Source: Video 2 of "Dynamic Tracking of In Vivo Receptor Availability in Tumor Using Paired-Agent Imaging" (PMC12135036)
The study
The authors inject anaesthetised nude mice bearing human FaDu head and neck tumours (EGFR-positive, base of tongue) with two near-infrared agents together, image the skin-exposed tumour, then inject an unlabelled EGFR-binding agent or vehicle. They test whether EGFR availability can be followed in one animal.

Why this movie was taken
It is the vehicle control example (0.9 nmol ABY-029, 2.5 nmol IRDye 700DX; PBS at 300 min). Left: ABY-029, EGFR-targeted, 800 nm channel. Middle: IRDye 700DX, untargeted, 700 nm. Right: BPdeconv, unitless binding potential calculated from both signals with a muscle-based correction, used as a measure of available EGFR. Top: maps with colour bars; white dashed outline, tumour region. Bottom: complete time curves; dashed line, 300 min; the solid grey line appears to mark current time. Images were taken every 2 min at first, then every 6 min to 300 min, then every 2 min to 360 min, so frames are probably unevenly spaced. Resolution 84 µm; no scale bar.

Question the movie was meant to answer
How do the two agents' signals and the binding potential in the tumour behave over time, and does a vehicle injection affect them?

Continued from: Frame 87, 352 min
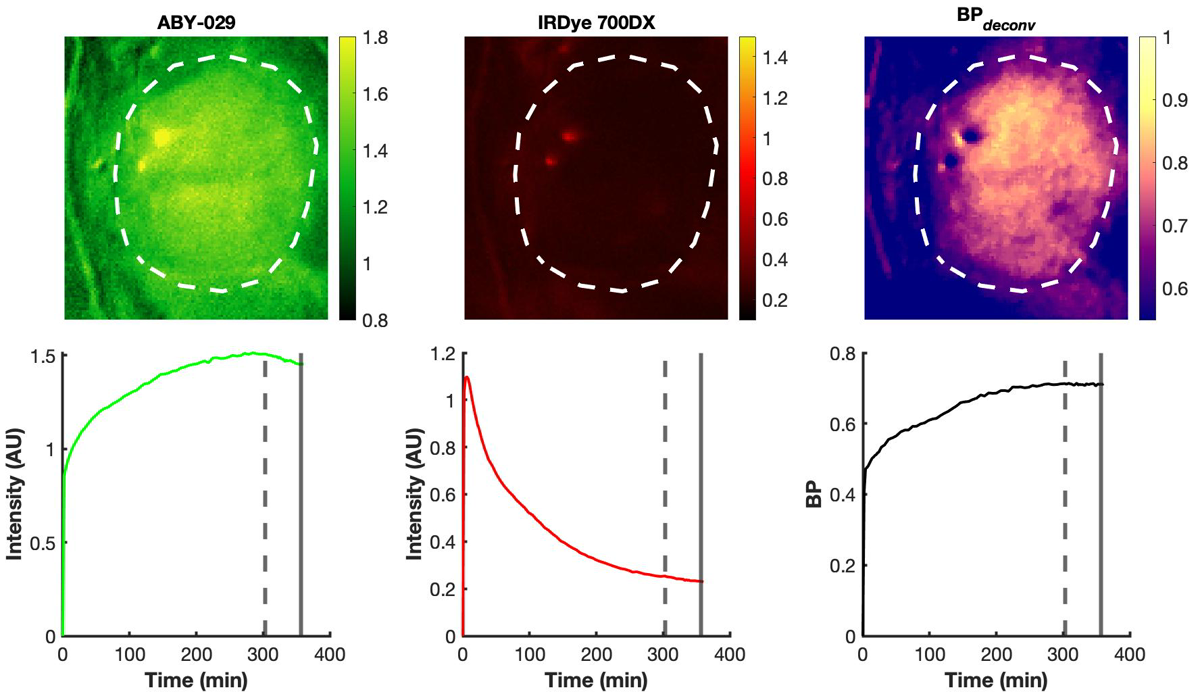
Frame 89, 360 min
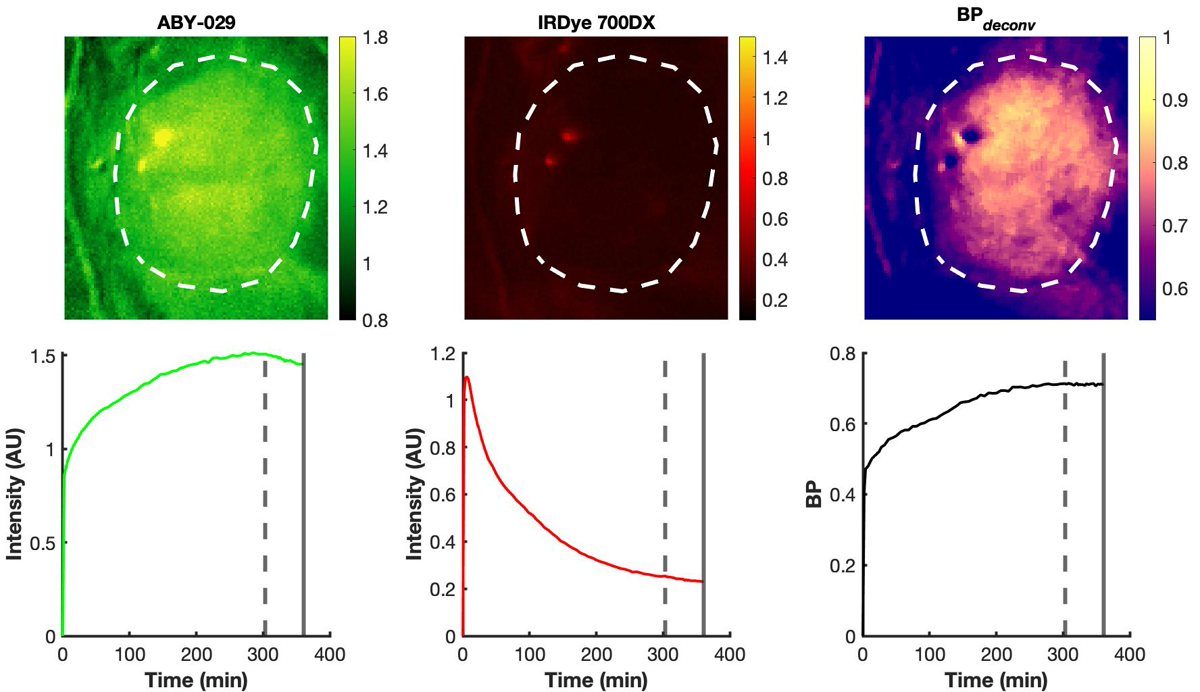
The tumour does not visibly change over these last few minutes: its EGFR-positive cells stay at the binding plateau to the end of the recording, about an hour after PBS. Mean ABY-029 remains near 1.45, IRDye 700DX near 0.23 and binding potential near 0.71, and the interior keeps its high values and its lower patch near one edge. Capture, rebinding and release are probably close to balanced, with only slow net loss of ABY-029.

The pits and high partners at the marginal spots are still there, and the single-frame flicker in their strength is too small and brief to mean receptor turnover.

This vehicle-treated animal therefore gives a steady baseline against the companion animals, where an unlabelled EGFR binder lowered mean binding potential by more than a third within an hour. Because nothing here blocks EGFR, this movie alone cannot show how much of the plateau is receptor-specific.

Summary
A FaDu tumour receives two tracers from the same blood. Both leak from its vessels, but only ABY-029 can bind EGFR on the carcinoma cells. Times follow the plots' clock. Within the first minutes IRDye 700DX peaked near 1.1, showing that the tumour was perfused, then drained ever more slowly to about 0.6 at 68 min, 0.27 at 266 min and 0.23 at 360 min. ABY-029 instead climbed from about 0.87 to 1.22 at 68 min and levelled near 1.51 at about 285 min, probably because receptors captured it faster than it escaped. From about 300 min it slipped to 1.45, and nearby tissue lost as much. Binding potential read about 0.47 within minutes, rose more slowly to 0.58 at 68 min and levelled near 0.71 from about 266 min. The slow rise most likely reflects receptor filling rather than new EGFR. High values filled the tumour interior and graded down toward the margin. PBS, at the dashed line, was followed by no step.

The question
Targeted tracer accumulates and is mostly held, untargeted tracer washes out, and binding potential rises to a plateau. The frames labelled 0, 82 and 217 min show this divergence clearly. Vehicle had no visible effect on binding potential: the frames labelled 217 min (before PBS) and 307 and 360 min (after it) share the same interior pattern, with a mean near 0.71. In the two companion animals, an unlabelled EGFR binder cut mean binding potential from about 0.69 to 0.41 and from 0.77 to 0.50, while ABY-029 in and around the tumour rose. Neither change occurs here, so neither is caused by the injection itself. The slow ABY-029 loss, about 0.001 per minute, becomes clear only around the time of PBS and of the faster imaging, so a small fluid or bleaching effect on that one channel remains possible. The movie answers the question clearly for this animal but only partly in general, because it shows one tumour without repeats. By itself it cannot show receptor specificity, since nothing blocks EGFR.

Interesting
First, binding potential reaches about two-thirds of its plateau within minutes and the rest over four hours. The early jump is probably not receptor capture: both companion animals are near zero by about 10 min, and here both tracers equal 1 at about 14 min, when a simple ratio would give zero. An offset in the correction is likelier, and would also inflate the plateau value. I am fairly confident about the mismatch and less so about its cause. Test by recomputing with a different reference tissue and measured plasma curves, and with a non-binding affibody.

Second, two spots near the margin keep IRDye 700DX while the tumour around them clears. The first holds near 1 until about 105 min and then drains to 0.6. They may be leaky vessels, pooled fluid or poorly drained pockets. Retention is convincing, its cause is not. The adjacent high–low binding potential pairs are misalignment: ABY-029 is offset from IRDye 700DX by the same amount at these spots and at skin folds, throughout the recording. Test with realigned channels, co-registered histology, vessel and lymphatic staining, and a second untargeted tracer.

Third, the interior exceeds the margin, and one lower patch inside an edge deepens from at least 134 min. Its ABY-029 nearly matches its surroundings but it keeps about 14% more IRDye 700DX, so slower clearance is the leading explanation, with carcinoma cell density or receptor access possible contributors. I am confident the pattern is real. Test by mapping EGFR, necrosis and perfusion in matched sections.

